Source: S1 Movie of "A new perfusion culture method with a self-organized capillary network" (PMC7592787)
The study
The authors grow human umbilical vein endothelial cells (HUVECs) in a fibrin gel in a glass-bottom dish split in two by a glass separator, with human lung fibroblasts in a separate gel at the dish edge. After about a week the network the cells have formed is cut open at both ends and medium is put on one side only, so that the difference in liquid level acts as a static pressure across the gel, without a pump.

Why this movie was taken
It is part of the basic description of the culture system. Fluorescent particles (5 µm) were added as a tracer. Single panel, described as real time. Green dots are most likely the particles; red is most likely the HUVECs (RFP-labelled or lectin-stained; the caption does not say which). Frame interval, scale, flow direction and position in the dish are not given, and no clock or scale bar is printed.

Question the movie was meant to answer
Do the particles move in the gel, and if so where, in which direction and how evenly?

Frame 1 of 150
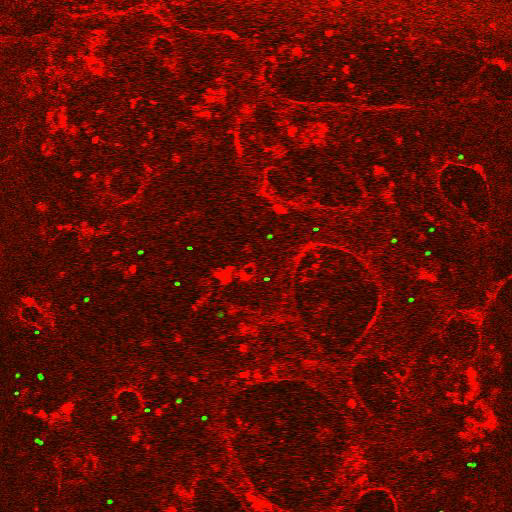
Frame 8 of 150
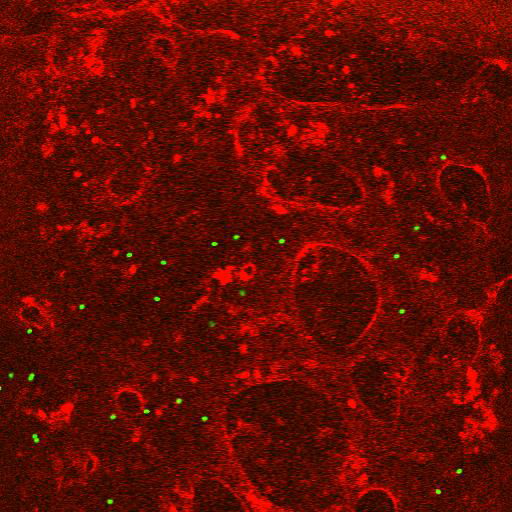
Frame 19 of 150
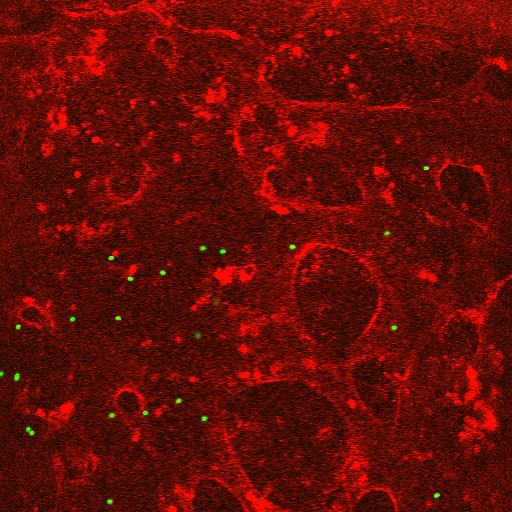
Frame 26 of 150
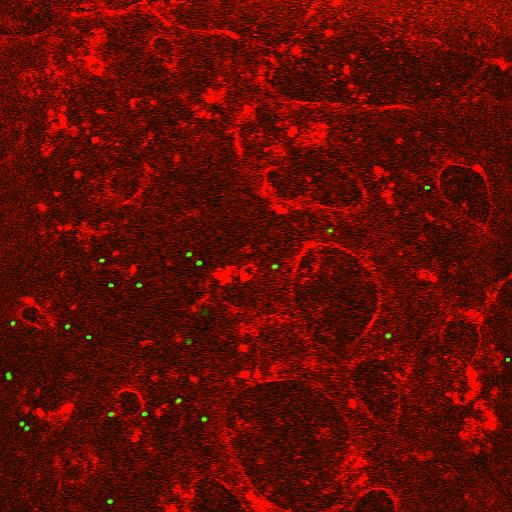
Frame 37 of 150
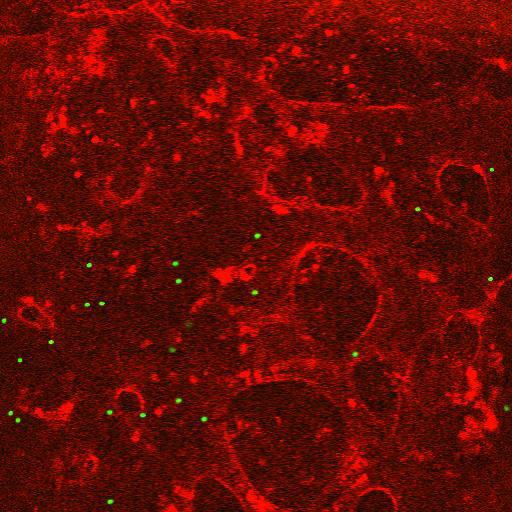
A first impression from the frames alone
Particles retrace the same plan-view path at different speeds, which suggests a flat, slit-like lumen rather than round tubes. Seen: a particle that blurs behind the central oval (frames 1-86) and a sharply focused one on the same stretch (about frames 39-150) follow nearly the same line, within about one particle diameter, yet the first is roughly 1.5-2 times faster. In the side route, the pair touching at frame 1 separates at once, but both members then follow the same line at clearly different speeds; later particles (frames 47-56 and 77-81) run along it too. Known: in a thin gap between two plates, viscous streamlines overlie one another at all depths while speed depends on height. Inference: the HUVECs have made a shallow, sheet-like lumen held apart by islands. The notes report depth-dependent speed, but not that the paths coincide. This would matter for shear estimates, because lumen height, not visible width, would then set wall stress.

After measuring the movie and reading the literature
Beads share paths but differ in speed
Beads carried through a home-grown blood-vessel network often follow nearly the same line at clearly different speeds, which fits a thin, flat vessel space, a shape that the paper's own side-view pictures of other dishes already show.

What is missing comes first. This field has no z-stack, frame interval or known pressures, so neither lumen height nor bead height can be measured here; depth as the cause of the speed differences is inferred. The effect was also not repeated in the three other movies opened, none of which uses sparse beads.

What is seen is solid. The stage does not drift and stuck beads jitter by at most 0.1 px. Among 36 moving tracks, 21 pairs (25 distinct tracks) run within 3 px of each other; in 12 of the 21 the speeds differ by more than 1.45 times, and in 6 by more than two. On the central route, blurred track 6 and sharp track 25 share 188 px of path, 0.4 px apart, at a ratio of about 1.5. In the side route the pair touching at frame 1 separates along one line, at 1.84. One correction: the blurred bead of frames 1-86 is track 10, which runs about 10 px aside and does not retrace track 25.

The flow slows by at most 1.45 times in the fit, too little for those 12 pairs, and the side-route pair passes the same places only 5-11 frames apart. In a held-out test, place alone predicts no speed (R2 -0.08), whereas place plus a per-bead factor predicts 87%. Each bead thus keeps a relative speed, as established fluid mechanics expects if height differs. Dimmer beads tend to be faster, although in matched pairs this holds in only 3 of 4.

Several measurements go against an ideal slit. Paths cross at up to 14.6 degrees, 8 of 21 pairs swap sides, and the speed ratio drifts along a shared path by a median of 1.57 times. Gap times speed is conserved for one pair of neighbouring tracks but not for others. An uneven lumen, or slow beads rolling on the endothelium, would do this; the paper notes that beads adhere.

The movie alone cannot exclude coplanar tubes. The paper's side views of other dishes argue against them: Fig 1h, Fig 2k, Fig 5e, S1b and a dextran-filled lumen between islands in S3d are all flat. Fig 1k is this movie drawn as overlapping tracks. Flow in a sheet between posts is a long-known idea (PMC5234697).

So the observation is real, the flat-lumen reading is likely but unmeasured in this field, and the shape is already pictured in the source. Only the path-versus-speed comparison is unreported in the text I read, and it is textbook physics.

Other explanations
1. Flow slowing during the movie: not sufficient. The fitted time factor falls 1.21 to 0.83, at most 1.45x, and 12 of 21 pairs exceed that. The side-route pair reaches the same places only 5-11 frames apart yet differs 1.84x; 31/33 are 4-14 frames apart and differ 1.81x. Adding time improves held-out R2 only from 0.87 to 0.88. About 5% as sole cause.
2. Slow beads rolling on or sticking to endothelium: not excluded. The paper says beads adhere to cells; tracks 16-17 creep at 0.15-0.19 px/frame. Would explain side swaps and drifting ratios. About 20% as the main cause; it also needs beads near a wall.
3. Coplanar round or deep tubes: the movie alone cannot exclude them, since they also give overlapping plan-view paths. The published side views argue against. About 5%.
4. Tracking, drift or duplicate frames: excluded; below 1%.

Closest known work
Nearest: PMC7592787 (source, opened): flat lumen (Fig 1h, S3d) and this movie's tracks (Fig 1k). Left as new: only the count of path-sharing beads with different speeds, and its small departures from ideal slit flow.
PMC5234697 (passages opened): red cells in microfluidic models of lung 'sheet flow' between posts. Same: quasi-2D flow round posts with varied tracked speeds. Differs: fabricated 5-10 um square-section gaps, dense red cells, no endothelium.
PMC11767722 (passages opened): self-formed HUVEC lumens; wall stress computed from the gradient normal to the plan-view lumen wall. Same: related network and the height-versus-width concern. Differs: device, no bead test.
PMC4968475 (not opened): forces on spheres near a wall, a lead for near-wall slowing.
No paper with this exact bead comparison appeared in 7 searches; that is not proof of absence.

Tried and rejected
Time decay as sole cause; drift and duplicate frames; track 10 as the retracing bead. Came out against or mixed: repeat in S8 and S2, uniform-height continuity test, constant speed ratio along a path and no side swaps, bright/dim pairs 3 of 4. Not run: depth-averaged flow model, because pressures and height are unknown.

